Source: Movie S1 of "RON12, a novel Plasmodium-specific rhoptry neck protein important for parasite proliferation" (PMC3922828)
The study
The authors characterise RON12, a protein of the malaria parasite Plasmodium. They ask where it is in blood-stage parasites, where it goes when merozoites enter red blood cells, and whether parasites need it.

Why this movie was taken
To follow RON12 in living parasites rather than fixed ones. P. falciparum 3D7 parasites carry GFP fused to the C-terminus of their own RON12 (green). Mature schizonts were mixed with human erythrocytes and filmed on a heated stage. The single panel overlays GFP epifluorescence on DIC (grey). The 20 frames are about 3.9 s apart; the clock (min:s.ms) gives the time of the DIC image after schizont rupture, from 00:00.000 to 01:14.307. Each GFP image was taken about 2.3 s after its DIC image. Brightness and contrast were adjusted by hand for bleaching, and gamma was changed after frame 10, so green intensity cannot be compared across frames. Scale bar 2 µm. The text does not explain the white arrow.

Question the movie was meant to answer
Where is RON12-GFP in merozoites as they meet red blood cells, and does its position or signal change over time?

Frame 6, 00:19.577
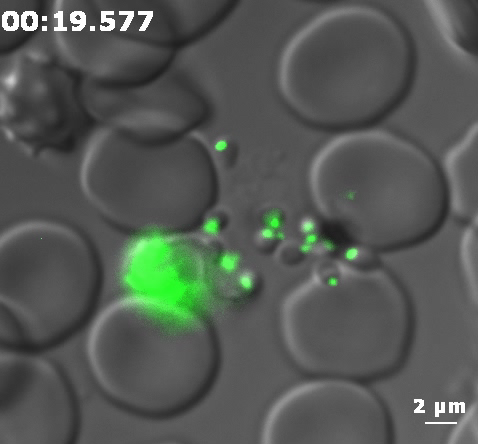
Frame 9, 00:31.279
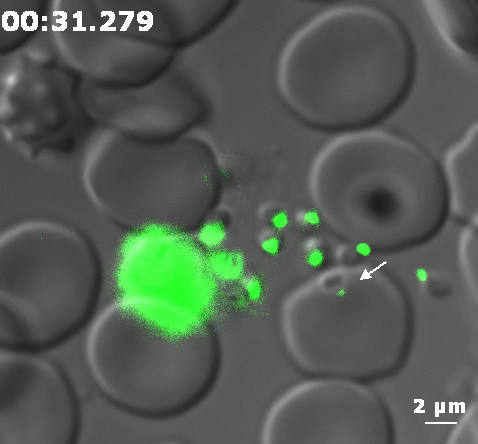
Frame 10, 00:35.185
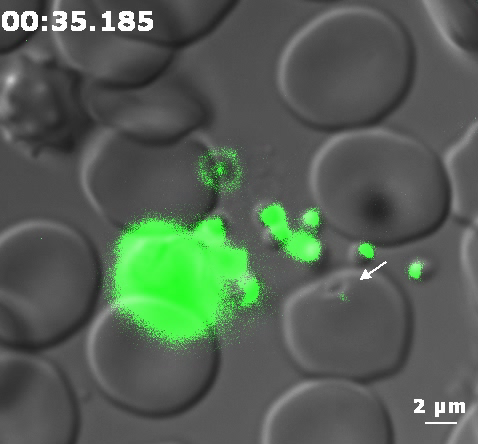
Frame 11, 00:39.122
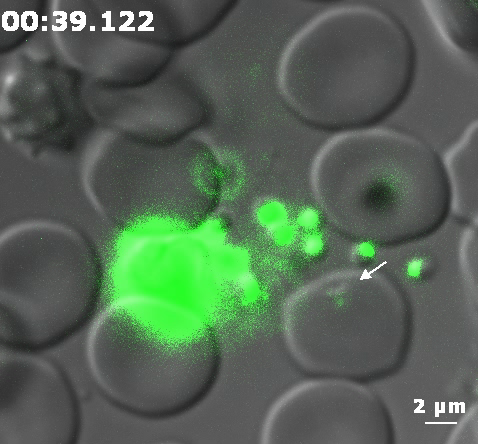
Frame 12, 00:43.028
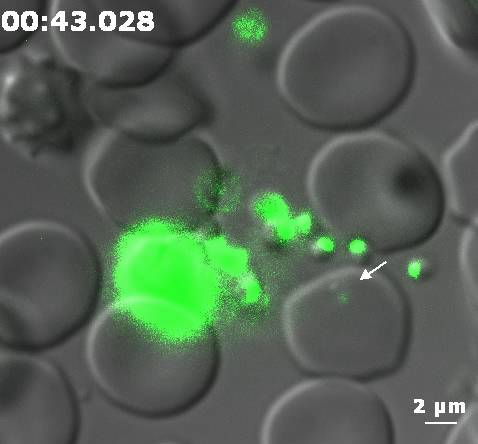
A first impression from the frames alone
RON12-GFP is lost from one merozoite during probable entry while free merozoites keep theirs. Frames: this merozoite sits in a host indentation with a compact focus on its host-facing side. The body then narrows, the rim closes over it, and the focus shrinks to a faint point between frames 6 and 10. The display is being brightened over the same frames and the other merozoites look brighter. The focus fades while the body is still sharp at first, so defocus alone is a weak explanation, and bleaching should affect neighbours equally. Known: rhoptry contents are discharged around invasion. Inference: RON12 leaves the apex during entry. This is one event with hand-adjusted display, so the amount is uncertain.

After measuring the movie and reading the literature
RON12 spot dims before malaria parasite entry ends
In the two invasions examined, one per movie, the fluorescent RON12 spot at the parasite's front dims strongly before or during entry, although the paper describes the spot as persisting until entry is complete; that the dimming is release of the protein was not seen.

A merozoite entering a red cell carries RON12 in the neck of its rhoptries, at the tip that meets the host. The first reader saw this tip signal fade during probable entry while other merozoites stayed bright. What is missing comes first: there is no unsecreted marker, z-stack or raw signal, so the cause of the fading, release in particular, is untested.

The fading itself is there in 2 of 2 invasions examined, one per movie. In the main movie the merozoite indents the rim in frames 6-7, narrows in 8, lies as an oval under the rim in 9-10 and then leaves focus. Ranked against the schizont in the same frame, which removes display changes, the spot falls through frames 6-11 and then levels off. Chained gain gives about 1, 0.84, 0.57 and 0.31 in frames 6-9, the last rough. A faint spot remains to frame 18, so 'lost' should read 'mostly lost'. Free neighbours are saturated, so their constancy is only a lower bound.

In Movie S2 the spot falls from 1.70 to 0.29 of one stationary merozoite's signal in frames 7-9. The parasite is then in a pit and is inside only by frame 12.

Defocus was the serious rival. Among 42 other equally dim spots in S2, none was as narrow as 3.0 px, whereas the invading spot at frame 9 was 2.89 px; simulated blur widens a clipped spot and dimming does not. The same test went against frame 10, which is as broad as a defocused spot and was dropped, and it does not clearly separate frame 8. Selective bleaching is not excluded.

The source paper reads disappearance of the spot as late release after invasion and uses frames 8-10 of this movie as Fig. 5 to argue that RON12 stays apical until completion. Position agrees: the residual is apical. Intensity does not. Fixed cells keep apical RON12 through late invasion, unquantified, which speaks against complete early loss and leaves partial loss or a tag effect open.

I favour partial release starting before or early in entry, at about 60%; the destination was not seen. Early or partial release of neck proteins is known for ASP and RON2 in fixed cells, and live discharge during entry for the bulb protein RON3. What is left as new is the earlier timing in two events. Fixed-exposure z-stacks with an unsecreted apical marker would decide it; constant summed signal, or a marker that fades equally, would refute it.

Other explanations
1. Defocus or apex tilt: about 15% as the main cause. For: single plane; S2 seen end-on; S2 frame 10 half-width 4.04 px is in the defocused range; the main body leaves focus by frames 11-12. Against: the a check width test for S2 frame 9; main spot not wider in frames 6-9 with the DIC body sharp. The width test has no equivalent set of dim spots in the main movie. Black-level clipping can narrow a dim spot, but in simulation not enough at the level tried.
2. Selective bleaching of a small pool, or bleaching in general: about 8%. For: the authors report bleaching. Against: same-frame references share the illumination, the S2 static merozoite holds, and the main fall stops after frame 11. Selective bleaching is untested.
3. Fluorescence change without release (quenching, host absorption): about 8%. Untested; haemoglobin absorption over 1-2 µm at GFP wavelengths should be small (established knowledge).
4. Display settings: about 4%. The rank measure ignores them, and the visible changes brighten the image.
5. Mixed-up merozoites: about 5%. Others pass in frames 4-5, but one body carries the spot from frame 6; S2 is crowded too.

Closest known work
Nearest is the source, PMC3922828 (opened): same protein and movies; reads loss as release, but places it late, during or after completion. Left as new: the earlier start of dimming in 2 events and a residual focus in 1.
PMC3458004 (opened, passages): fixed P. falciparum; ASP and RON2 release early, following the junction, PFF0645c only after entry; mid-invasion ASP-HA is mainly retained at the tip or at the junction. Same staged, partly retained release; other proteins, fixed cells.
PMC8206130 (opened, passages): live RON3-mNeonGreen, a rhoptry bulb protein, released onto the invagination and vacuole membrane during internalisation. Same live discharge during entry; bulb protein.
PMC8989874 (abstract only): RhopH proteins released into the nascent vacuole.
Seven searches found no later live RON12 study, within open-access titles and abstracts.

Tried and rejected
A fixed-box peak search jumped to neighbours and was discarded. Display sums alone were not trusted. Gain fits for 8-to-10 are weak, so the rank measure carries the trend. S2 frame 10 was first counted as dimming; the width control puts it in the defocused range, so it was dropped, along with any reading of it as a GFP ring in the vacuole. S2 frames 11-14 were not used because the track jumped. A wider 10-px sum in S2 also falls in frames 7-9 (62.4, 39.4, 13.2), where simulated blur to the frame-9 level keeps about two thirds or more of it.

